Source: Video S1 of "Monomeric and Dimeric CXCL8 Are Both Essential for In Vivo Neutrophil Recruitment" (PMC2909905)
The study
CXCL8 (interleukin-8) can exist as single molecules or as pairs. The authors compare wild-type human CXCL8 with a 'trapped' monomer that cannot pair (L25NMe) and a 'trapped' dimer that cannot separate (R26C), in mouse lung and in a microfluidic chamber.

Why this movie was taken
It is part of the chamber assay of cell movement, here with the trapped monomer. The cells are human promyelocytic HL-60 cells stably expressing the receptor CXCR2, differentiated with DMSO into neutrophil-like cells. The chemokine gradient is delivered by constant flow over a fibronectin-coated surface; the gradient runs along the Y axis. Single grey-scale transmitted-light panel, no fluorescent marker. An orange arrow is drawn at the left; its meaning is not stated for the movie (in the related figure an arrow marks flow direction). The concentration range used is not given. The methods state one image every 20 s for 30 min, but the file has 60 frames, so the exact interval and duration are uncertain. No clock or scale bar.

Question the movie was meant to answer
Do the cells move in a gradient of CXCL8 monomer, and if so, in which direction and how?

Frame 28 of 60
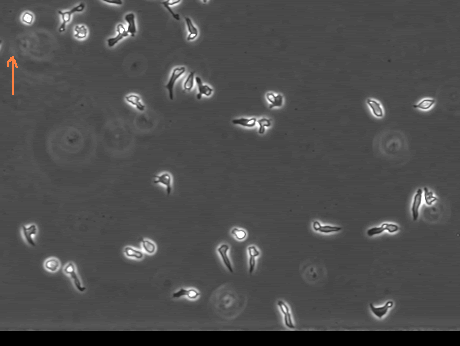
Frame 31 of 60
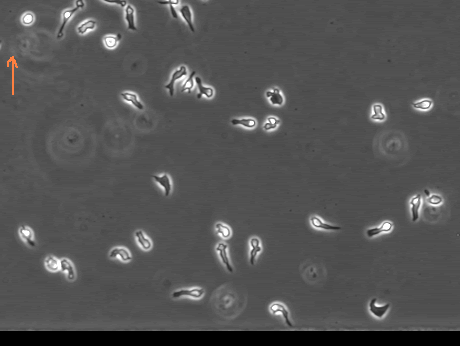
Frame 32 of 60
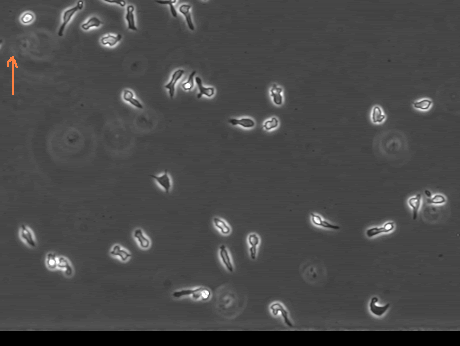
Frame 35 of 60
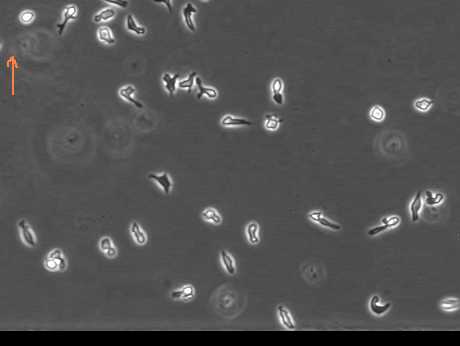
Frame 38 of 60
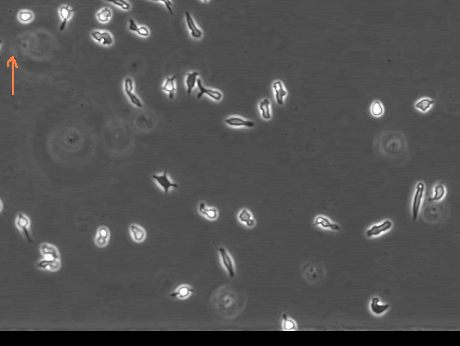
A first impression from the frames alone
A late-arriving cell polarises within a few frames, travels, then rounds up and stalls: a built-in time-shifted experiment. Seen: the cell appears round at 28, has lobes by 31, is elongated by 32 and moves arrowward and left until about 38. It is then round and bright at 39 and nearly stationary until about 56. Several cells present from frame 1 took far longer to travel; the touching pair did so only after about frame 26. Inference: landing on fibronectin in an established gradient may trigger polarity quickly, so slow starters may be limited by contact, adhesion or readiness, not by ligand. Its short run might reflect rapid CXCR2 desensitisation. One cell only, and its earlier exposure in suspension is unknown.

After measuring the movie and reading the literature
One cell lands, shifts, crawls, then stops
One floating white-blood-cell-like cell lands midway through the film, shifts sideways for three frames while nearly round, crawls briefly and then sits round and still, as several of its neighbours also do.

This report rests on one landing cell in one movie. The tests most needed, the direction of flow, adhesion, receptor level and repeat landings, could not be made.

The arrival is real. The cell is absent at frame 27 and present at 28, both tailed neighbours are intact, and drift is below 0.6 px.

The order given by the first reader needs one change. The cell moves first and elongates later. Over three frames it shifts 16.2 px, almost all leftward, while nearly round. None of 408 comparison windows in this movie and none of 79 in the dimer movie reach this; the maxima are 11.3 and 14.1 px. Carriage by flow is my preferred reading, at about 0.55. Figure 7 draws flow leftward and perpendicular to the gradient, and some passing objects are stretched along X. Several results count against it. A lobe points left at frame 28. Settled round cells show little leftward drift. Nearly round cells in the dimer movie crawl quickly along the arrow, and only one of six of its larger round shifts went left. The figure and movie draw vertical arrows oppositely. Active gliding therefore stays open.

The cell then has a front and rear at about frames 32-38, and is round from 39 with small leftward slips.

The quick onset is not shown to be special. Residents round at frames 25-40 elongate as much within four frames 40% of the time. Counted from frame 1, residents first elongated at frames 4 to 37 and one never did, so the arrival looks quick on that count, but frame 1 is not their landing time. Some already have tails at frame 1. HL-60 cells can polarise within a minute of pathway activation, in the nearest paper I opened (PMC2518103). The arrival touched a resident without delay, which does not favour contact as a general brake, though this is again one cell.

The stall is not special either. Six of 17 residents sit round longer than its 23 frames; eleven sit for less. Rounding rises across the movie late on, but mainly after this cell stopped, so a shared decline explains it only in part. Desensitisation is proposed by the paper for mice and is untested here. Weak grip is as plausible.

The dimer movie has no landing, so there is no repeat and no control. The source paper does not report the event. What is left as new is a single anecdote. The practical point is that the first steps after landing should be scored separately from crawling.

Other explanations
(a) Landing in a ready gradient gives unusually quick polarity, so slow residents are limited by contact or readiness: about 0.1. For: 4 frames from landing, against first elongation at frames 4-37 in residents counted from frame 1. Against: resident landing and exposure times unknown; some already have tails or lobes at frame 1; onset chance at 25-40 is 0.40 per 4 frames; the arrival touched a resident and was not delayed.

(b) Rapid CXCR2 desensitisation ended the run: about 0.1, untestable here. For: the paper suggests that soluble monomer may desensitise the receptor. Against: 6 of 17 residents sit round longer; zebrafish Cxcr2 stays at the surface at wounds. Onset against end of polarity in 14 residents shows no correlation (rho -0.21, p 0.48), but landing times are unknown, so it is neutral.

(c) Movie-wide late rounding (light, gradient or temperature): about 0.3 as a contributor. For: round fraction 0.45 at 37-42 to 0.75 at 55-60. Against: the arrival stops at 39, before that rise; 3 of 14 residents are still polar at 60.

(d) Weak adhesion or poor condition of a recently floating cell: about 0.35, overlapping the best explanation. For: round, bright, late slips. Against: it did polarise.

(e) Active amoeboid gliding while nearly round in frames 28-31: about 0.4 as the alternative to passive carriage. For: lobe at 28; round movers in the dimer movie. Against: faster than all comparison windows, and constant.

(f) Crawled in from or split off a visible neighbour: below 0.03.

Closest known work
Nearest opened: PMC2518103 (passages). HL-60 neutrophils on fibronectin polarise and start migrating within a minute of synthetic PI3K activation, and also polarise under uniform fMLP. Same: quick polarity from a round state (4 frames here, 80-120 s if 20-30 s per frame). Differs: settled cells, other stimulus, no landing. Left as new: only one anecdote of a landing cell.
PMC3158102 (opened, passages): CXCR2 HL-60 cells or neutrophils in a CXCL8 gradient, assessed after 20 min; no landing-aligned timing.
PMC6856356 (opened, passages): zebrafish Cxcr1 internalises, Cxcr2 is sustained; bears on the desensitisation idea, different system.
Not opened, search text only: PMC3084714 (modelling with receptor desensitisation); PMC7231302 (flow-free chambers); PMC10503216 and PMC8202084 (neutrophils under flow on endothelium).

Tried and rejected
Drift, splice or focus jump at 27-28: rejected. Shedding by a neighbour: rejected. Other landings as replicates: none; late-starting tracks are separations or edge entries. Landing clock from resident onset and end: uninformative. My first roundness comparison used 17 selected tracks and 314 windows and left out fast tracks 4, 15, 31 and 36; redone with every track of 15 or more frames and the dimer movie, result still 0, but the dimer maximum rose to 14.1 px, so I lowered passive carriage. Flow sign from passing objects and top-edge dimer cells: failed. My first report gave the speed of the crawling phase relative to the landing phase wrongly; corrected to steps of 1.0-7.4 px. Limits: windows overlap, some tracks are fragments or members of clusters, thin dark tails can be missed by segmentation, and pixel scale may differ between movies.

